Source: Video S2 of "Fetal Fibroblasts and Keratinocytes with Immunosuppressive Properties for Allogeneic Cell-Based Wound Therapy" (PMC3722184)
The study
The authors isolate and bank fibroblasts and keratinocytes from the skin of a single human fetus (19 weeks gestational age), characterise them, and test in culture whether they could be useful for a donor-derived wound dressing. Part of the work compares each cell type alone with the two grown together.

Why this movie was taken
It is one of three scratch-assay movies (keratinocytes, fibroblasts, or both in co-culture); this one shows fetal fibroblasts alone. Cells were seeded at 100,000 per well in 12-well plates and grown overnight to a confluent monolayer, scratched with a pipette tip, and the medium was replaced at once with fresh non-supplemented medium. Single panel, greyscale transmitted light, with no fluorescent marker; the cell-free strip is the scratch. Frames were taken every 10 min at 37°C and 5% CO2; the printed clock (apparently h:min) runs from 00:00 to 22:10. No scale bar is visible and no scale is given.

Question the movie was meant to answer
How do fetal fibroblasts alone behave at the scratch over time, and how does the extent of the cell-free area change, if at all?

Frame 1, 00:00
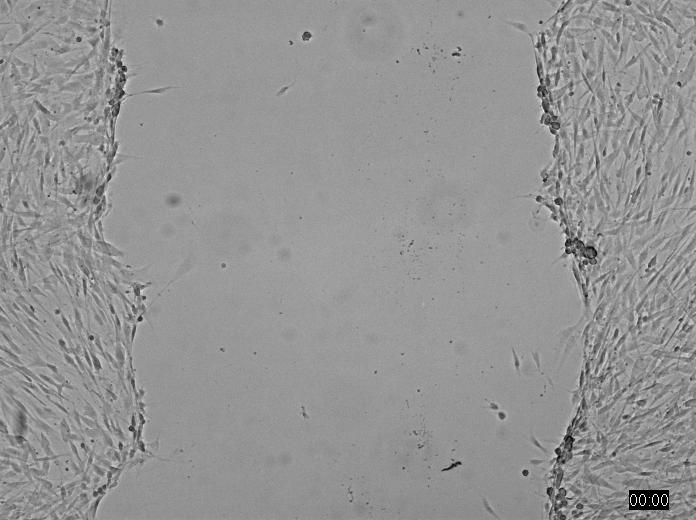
Fetal dermal fibroblasts, the collagen-making cells of skin, form a crowded monolayer on either side of a strip cleared by the pipette tip. They are spindle-shaped mesenchymal cells that pack into swirls of parallel neighbours and grip the dish through integrin adhesions, with contractile actomyosin inside. In other fibroblast cultures, crowding restrains movement. Losing neighbours on one side lets a cell push out a Rac- and actin-driven front toward the open space and pull itself forward, usually as a loose stream of individuals rather than the cohesive sheet keratinocytes make. The experiment asks how far these cells go without keratinocytes. The medium is non-supplemented, so if it lacks serum, proliferation should contribute less than migration, though the movie cannot assume that.

At 00:00 the wound is wide open and its margins still look mechanically injured: rounded cells and clumps line both edges, probably torn loose or rolled back as the tensed layer recoiled. Behind them the fibroblasts remain spread and aligned. A few margin cells already extend thin processes into the gap, and several isolated spindle cells lie within it, probably missed by the tip or early leavers. These stragglers could seed the gap independently of the advancing edges.

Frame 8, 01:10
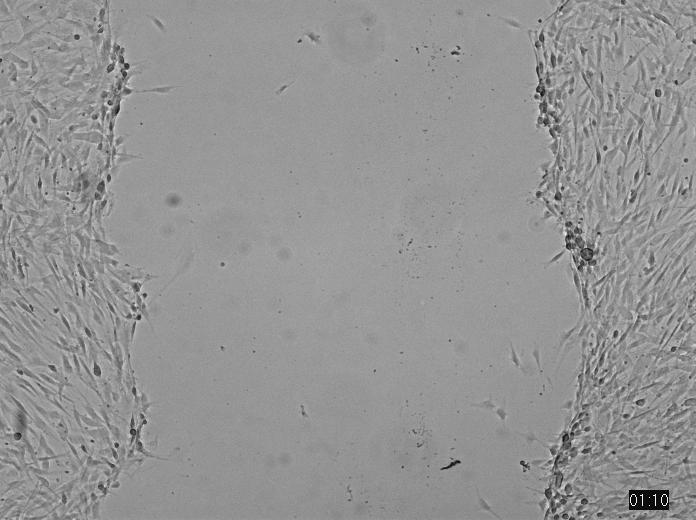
The fibroblasts are recovering from the scratch rather than closing it: both margins lie almost where they began, and the change is in cell attachment and shape. Several compact, rounded cells in the gap flatten and put out processes. A pair near the lower right margin does this clearly, one of them spreading by about 00:40 and the other following, and a round cell near the top of the gap becomes angular. They survived dislodgement and probably are re-forming integrin adhesions, with actin polymerisation pushing the membrane outward.

Another round cell, just off the lower right margin, behaves differently. It elongates at about 00:50, then blebs violently at 01:00 and is pinching into two dark, compact parts by 01:10. This could be a mitosis ending in a blebbing cytokinesis, or apoptotic fragmentation of an injured cell; so far nothing has re-spread to decide it.

The clumps on the right margin loosen into separate rounded cells, probably as torn, contracted cells relax and regain contact. Beside the central clump, one cell extends a pointed process into the gap. The pre-existing spindle cells scarcely move, so directed migration has hardly begun, perhaps because margin cells must first rebuild adhesions and polarise.

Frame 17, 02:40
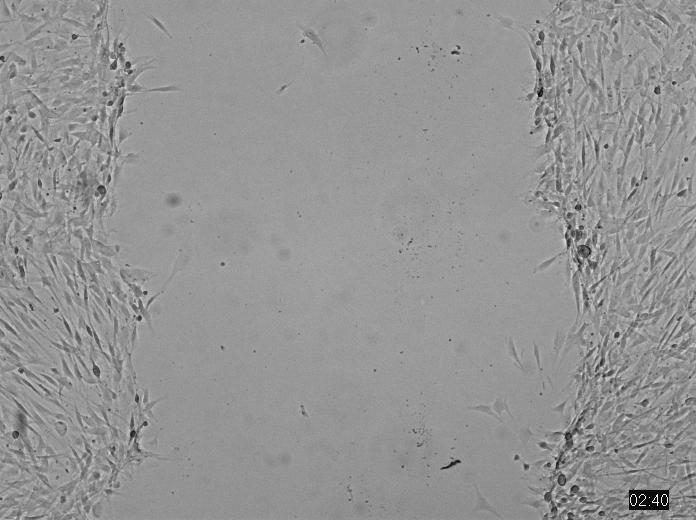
The margin fibroblasts are now polarising toward the open space, while the damaged edge rebuilds itself. Along the upper right margin, rounded cells become angular and then flatten or elongate, so by 02:40 much of that clump has merged into a fringe of spread cells. This gradual change supports the earlier reading that many were viable cells regaining adhesion. The central and lower clumps recover less, and one large rounded body persists, perhaps an aggregate or a dying cell.

On both sides, more margin cells project pointed or fan-shaped processes into the gap, and the cell beside the central clump stretches farther out. Actin-driven protrusion and new integrin adhesions probably underlie this, with the free side setting direction. In the gap, the upper cell lengthens and the lower right pair broadens, but most isolated cells stay near their starting positions. Spreading and protrusion still outpace movement of cell bodies, so the wound has barely narrowed.

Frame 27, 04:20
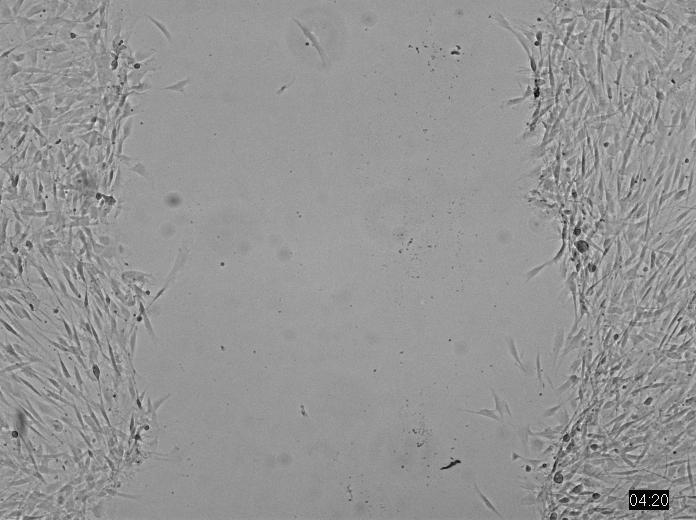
The first fibroblast now appears to complete a migration step. Off the upper left edge, a cell whose body already lay in the gap at the start, held to the margin by a thin tail, draws that tail in and by 04:20 lies free with a broader front facing the wound. Probably the leading adhesions held while actomyosin contraction pulled the rear forward and the trailing adhesions let go.

Other leaders stay in contact with what lies behind. The cell beside the central right clump reaches farther, and from about 03:40 a dark margin cell stretches out behind it, until the two form one curved line with a narrow waist at 04:20. This is probably a leader and a follower in tandem rather than one very long cell. Another cell at the upper right margin stretches into a long spindle. Single cells and short chains are the loose mode expected of fibroblasts.

The isolated upper and lowest right cells slim into spindles without travelling far, so becoming polarised does not guarantee displacement. The central clump continues to thin out, though its large rounded body persists. The gap has narrowed only by about a twentieth, because only scattered leaders have advanced.

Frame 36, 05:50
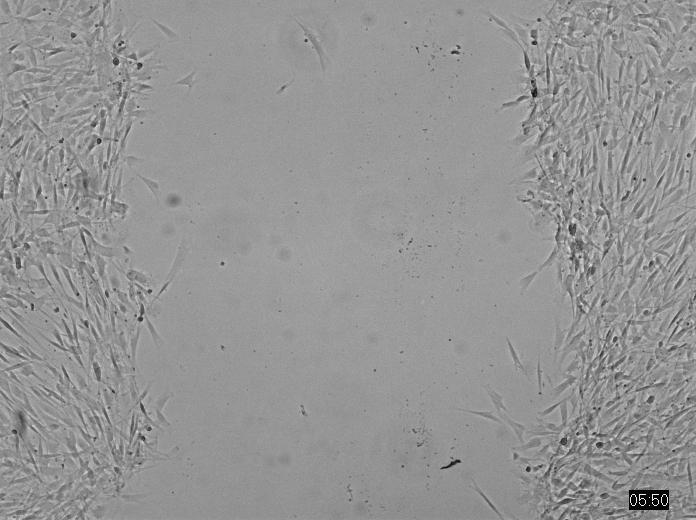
The fibroblasts are still resolving the scratch injury while a few more leave the margins singly or in short chains. In the central right clump, the large rounded body loses its compact outline, mostly after about 05:00, and by 05:50 only a flatter, irregular patch remains. Rounded cells at the lower right margin also become fewer. The earlier suggestion that the large body was dying is therefore weaker: it was probably contracted cells re-spreading, although break-up of an aggregate is possible.

On the left, a broad margin cell moves into the gap and now trails a thin tail, a second probable case of protrusion followed by traction. At lower right, a margin cell stretches out beside the isolated pair, so stragglers and leavers are beginning to meet. The leader beside the central clump broadens at its front, while the probable follower behind it draws out from the margin and the waist between them persists.

The isolated spindles hardly move and the gap remains wide, so open space alone has not produced rapid, persistent migration.

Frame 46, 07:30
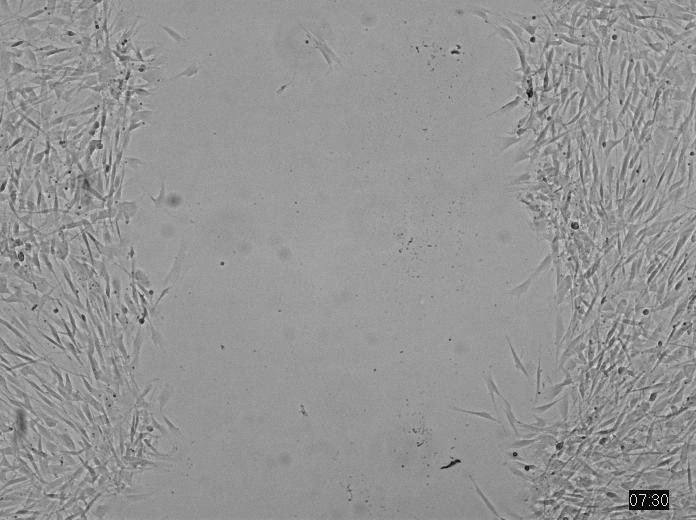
The fibroblasts have largely finished repairing the edge and now push it forward slightly, mostly by extending processes. In the central right clump, the irregular patch spreads out by about 06:40, leaving one compact round cell that persists to 07:30. Most of that clump was probably viable cells regaining adhesion. The remaining one may be dying or failing to attach, and it shows no division.

Just above, margin cells send broad, thin fans and a pointed process into the wound, probably Rac-driven actin protrusions with new integrin contacts beneath them. The leader beside the clump advances its front only a little; the cell behind it thickens, and the bridge between them stays thin.

The cell that freed itself on the left drifts a short way and turns branched, as if protrusions compete and no single front dominates. The isolated upper cell broadens and forks at one end, and the lower right pair slims into spindles, all with little displacement. The wound is only about a tenth narrower than at the start: motile machinery is active, but persistent directed travel remains weak.

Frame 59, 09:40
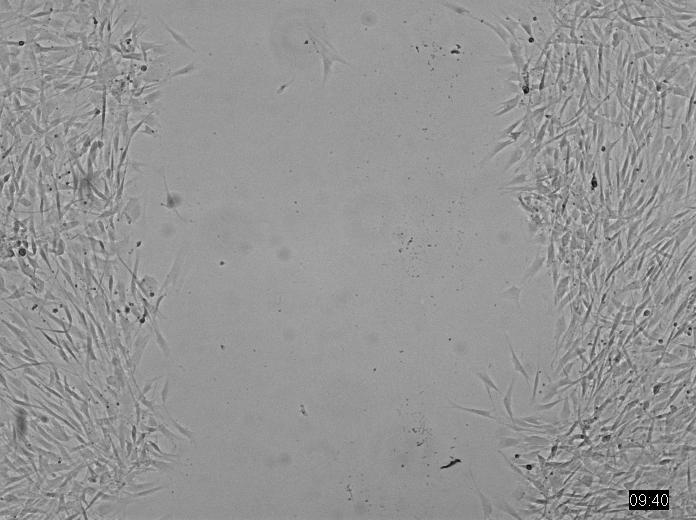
The fibroblasts keep advancing singly or in short chains, and one chain now comes apart. Beside the central right clump, the bridge between the leader and the cell behind it thins, and by about 09:20 a small, fan-shaped front lies apart from a spindle body nearer the margin. No rounding precedes the break, so division is unlikely. Probably the two cells in tandem have pulled apart; an unresolved thin process or shedding of a cytoplasmic fragment is also possible. The front itself hardly advances.

Above the clump, margin cells extend pointed processes a little farther, while the cell at the top right moves outward on a long tail, consistent with protrusion outpacing rear retraction. On the left, the freed branched cell slims into a spindle, and the isolated upper cell becomes three-pronged, both with little net travel.

The clump's last compact round cell shrinks and is gone by about 08:40, having spread or detached. A different cell behind the margin condenses by 09:20 and carries small blebs, more like death than mitosis; no daughters are visible. The wound remains wide.

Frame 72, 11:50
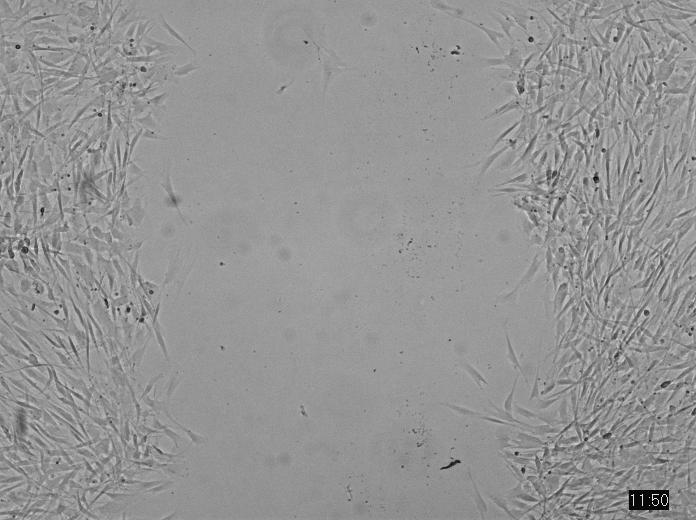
The fibroblasts are still probing the open space more than crossing it. Below the central right clump, the spindle behind the isolated fan elongates forward until by about 10:40 the two form one continuous line again, and they remain so at 11:50. Probably the follower has caught up and touches or overlaps the leader, although a very thin process may have linked them throughout. Either way the rear body has moved toward the front, consistent with traction along a path the leader already holds.

Margin cells above the clump lengthen their pointed processes, and at lower left a tethered leader edges outward with a broadened front. The lower right spindles inch away from the margin, whereas the freed left cell and the isolated upper cell remain nearly stationary.

The condensed cell behind the margin stays dark and compact without producing daughters, making death likelier than mitosis. Nearby, several cells look denser from about 11:10, perhaps contracting or crowding. The wound narrows only locally.

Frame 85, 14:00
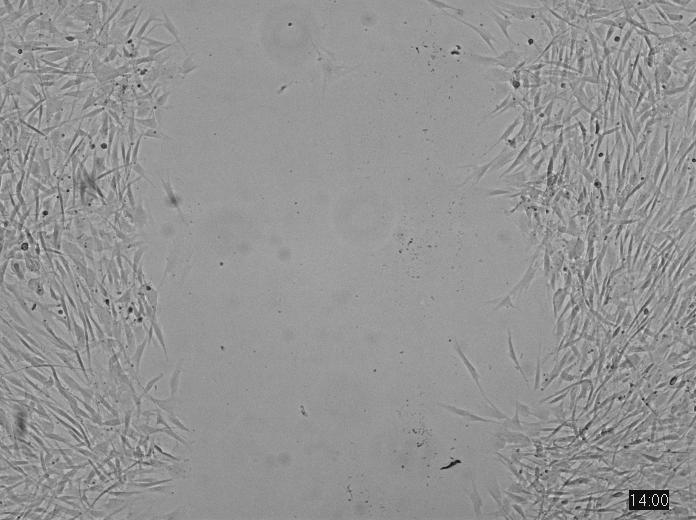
The fibroblasts are gaining and losing ground at the same time, so protrusion yields little net closure. On the right, a margin cell above the central clump pushes a broad, forked front farther into the wound, clearly by 13:00. Below the clump, the front of the tandem pair splits into a branched fan but stays in contact with the spindle behind it and barely advances, probably because competing protrusions divide its traction.

The lower right gap spindle makes the clearest advance, lengthening into the wound with a thin tail behind it. Its neighbours mostly reshape in place.

On the left, the lower tethered leader reaches out until about 13:20, then its tip draws back, and an upper margin spindle shortens into a triangular cell. Probably their new adhesions failed to mature and actomyosin contraction reversed the gain. The isolated upper cell flattens without travelling.

The condensed cell behind the right margin remains compact without daughters, further favouring death. The wound is still wide.

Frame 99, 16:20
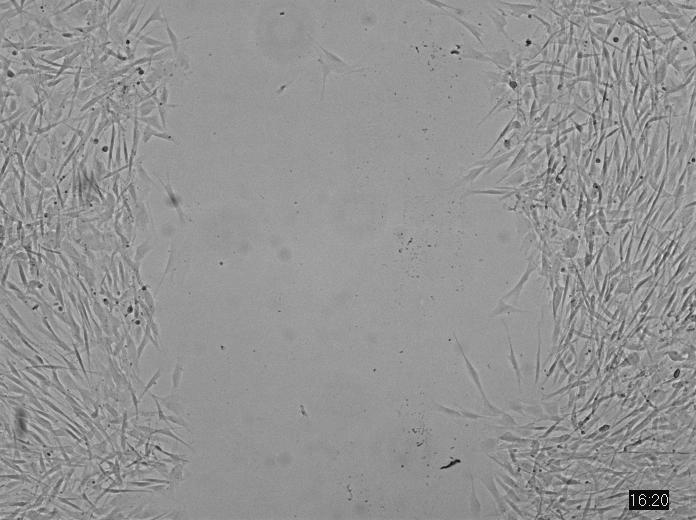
The fibroblasts still extend, pause and reshape rather than travel steadily. Beside the central right clump, one margin spindle sends a pointed process into the wound, mostly by 15:10, then holds its reach through 16:20. The broad, forked front just above it narrows into tapered processes with no lasting gain. Probably some leading contacts mature enough to hold, while weaker fans collapse before traction can move the cell far.

Below, the tandem pair becomes distinct again: by about 15:40 the front is a triangular cell with a process of its own toward the margin, and behind it lies a thicker spindle that only touches it. The front barely advances. The lower right spindle that led at 14:00 also gains little, so that advance was not sustained.

The flattened isolated cell regains three sharp, thicker prongs by 16:20 without travelling far. It is alive and contractile, but its opposing attachments may cancel one another's pull. At such low density, crowding cannot explain its near-standstill; weak migratory signalling in non-supplemented medium might. The left margin mostly reshapes in place, and the wound stays wide.

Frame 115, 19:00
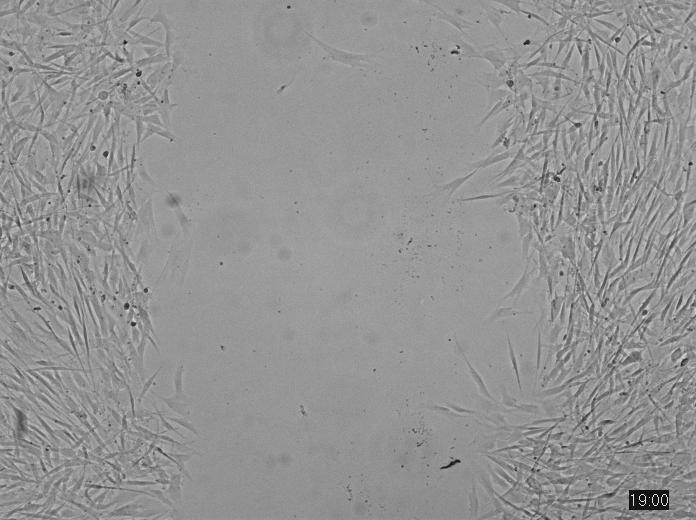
The fibroblasts show that traction can follow when one axis of polarity wins, but only locally. The isolated upper cell withdraws its lower prong and becomes drawn out along one axis by about 17:40. Its body then lies somewhat toward the opposite end, its clearest shift in hours though still small. This supports the earlier idea that opposing attachments held it in place: probably one adhesion released and actomyosin pulled the body toward those that remained.

Above the central right clump, the tapered margin cell moves its tip steadily outward, regains a broad front by about 18:20 and carries it farther by 19:00, leaving a narrow stretched body behind. The pointed spindle beside it gains a little and then holds.

Below the clump, the front cell of the tandem pair flattens into a slender, sideways cell that by 17:40 lies clear of the spindle behind, though a thin link may be unresolved. At lower right, the long gap spindle shortens, while margin cells below it turn into a fan of spindles pointing into the wound. The left margin gains little, and the wound remains wide.

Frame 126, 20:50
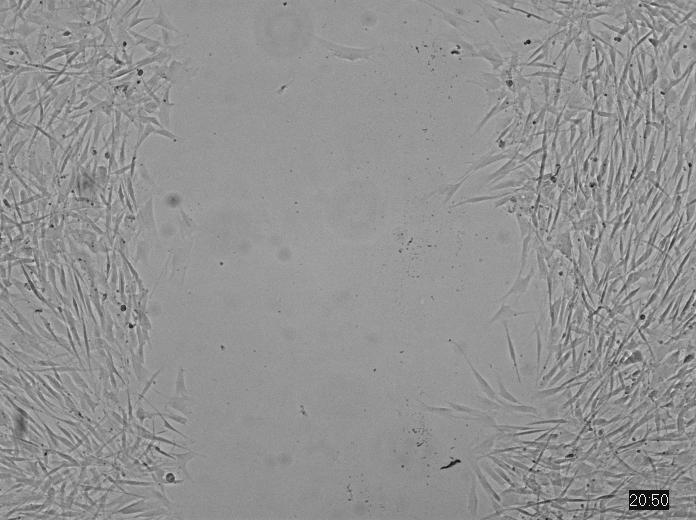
At least one fibroblast divides while the leaders still trade shape for very little distance. Behind the upper left margin, a spindle cell rounds up at 19:00, splits into two at about 19:30, and the daughters lie end to end as flattening ovals by 19:50. This is a complete mitosis, so some cells still cycle in the non-supplemented medium. At the lower left margin, a flat cell contracts at 20:10 and is a compact sphere from 20:20 to 20:50. It could be entering mitosis too, or dying; no daughters are visible.

Beside the central right clump, the pointed spindle edges farther into the wound as its body broadens and pales, so it is probably spreading on new adhesions. The front just above carries a finer process slightly ahead, but its body barely follows. Below the clump, the slender sideways cell reopens into a triangular front without advancing, again suggesting a live actin machinery that lacks persistent polarity.

The isolated upper cell thins its long process while its body stays almost in place. Among the lower right cells, one draws out into a clear spindle and a leader's tip gains slightly. The wound remains wide, with gains confined to scattered leaders, mostly on the right.

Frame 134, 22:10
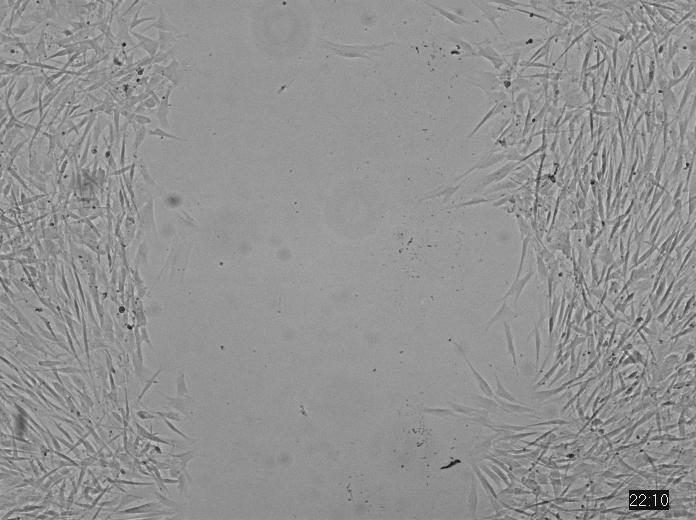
The fibroblasts end the movie alive, motile and in a few cases dividing, but they have not closed the wound. At the lower left margin, the rounded cell cleaves into two by 21:00. One daughter flattens almost at once, the other stays round until about 21:30, and by 21:40 both are spread. Rounding, cleavage and re-spreading of two daughters make this a mitosis, the second seen since 19:00. Such divisions on the left add cells without visibly moving that edge.

Beside the central right clump, the forked leader's tip creeps a little farther out, while the pointed spindle below it holds. The triangular cell below the clump turns and again approaches the spindle behind it, so their contact seems changeable. An upper left margin cell slims and points farther into the wound. The isolated upper cell stretches at both ends without travelling; it now shows two parallel strands, so it may be two overlapping cells or one flat cell with thick edges.

Over 22 hours the strip has lost roughly a quarter of its width, mostly from the right, where the edge advanced about one spindle length; protrusion rarely became persistent displacement. Weak growth-factor stimulation could explain this; whether keratinocytes supply the missing signal needs the co-culture movie.

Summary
Fetal fibroblasts enter the space as loosely connected individuals and short chains: actin-driven fronts probably extend on new adhesions, contraction pulls the body, and the rear must release. At 00:00 the scratch had left rounded, clumped cells along both margins. Until about 07:30 much of the activity was recovery: many rounded cells flattened and rejoined the fringe, and a rounded cell in the gap became a spindle by 04:20. From about 04:20 scattered leaders advanced, some detaching and others touching a follower behind, as in the tandem pair below the central right clump that parted and met again. The gap narrowed gradually: by about a tenth at 07:30, a fifth at 16:20 and nearly a quarter at 22:10. The left edge hardly moved after 14:00, while the right edge kept gaining. Two cells on the left divided late (rounding at 19:00 and at 20:20, daughters spread by 19:50 and 21:40). A round cell in the gap split into two compact bodies at about 01:00, but neither spread, so it was either a failed division or a death. Continuous sheet advance never appeared, and the wound stayed open.

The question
Fibroblasts alone migrate into the scratch singly or in loose chains, and the cell-free area shrinks without closing. Measured from the texture of the cell layer, mean gap width falls by about 23% and area by about 25% in 22 hours, with closure slowing slightly over time. The right edge advances two to three times as far as the left, by roughly one spindle length. Ragged margins and stragglers make the edge ambiguous, there is no scale, and this is one field. Migration accounts for the visible gains at the leaders; some division occurs, but its share cannot be measured. Comparison with the companion movies needs care: the keratinocyte and co-culture strips start less than half as wide, and scattered single cells soon occupy them, so percentage closure would not be a fair contrast without replicates.

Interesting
1. Advance may be tied to cell alignment, but weakly. The lowest right cells turn to face the wound and gain most, and the middle left cells lie along their edge and gain almost nothing; yet the middle right margin advances with its cells still along the edge. Across sixteen stretches of margin, orientation at 05:00 and later gain correlate only loosely (r about 0.35). Test: scratch monolayers pre-aligned on grooves, parallel or perpendicular to the wound.

2. The isolated upper cell changes from spindle (04:20) to three-pronged (09:40, 16:20) to stretched along one axis (22:10), moving only about a tenth of the wound's width. Persistent polarity, not protrusion, may be limiting. Sure of the behaviour, less sure that it stays a single cell to the end; the explanation is a guess. Test: add PDGF or serum, vary fibronectin, and track persistence with labelled adhesions.

3. Many rounded edge cells re-spread within hours (00:00 to 07:30), so early delay may reflect recovery from injury. Fairly sure of re-spreading, less of its effect. Test: compare scratches with removable-barrier gaps, using a viability dye.

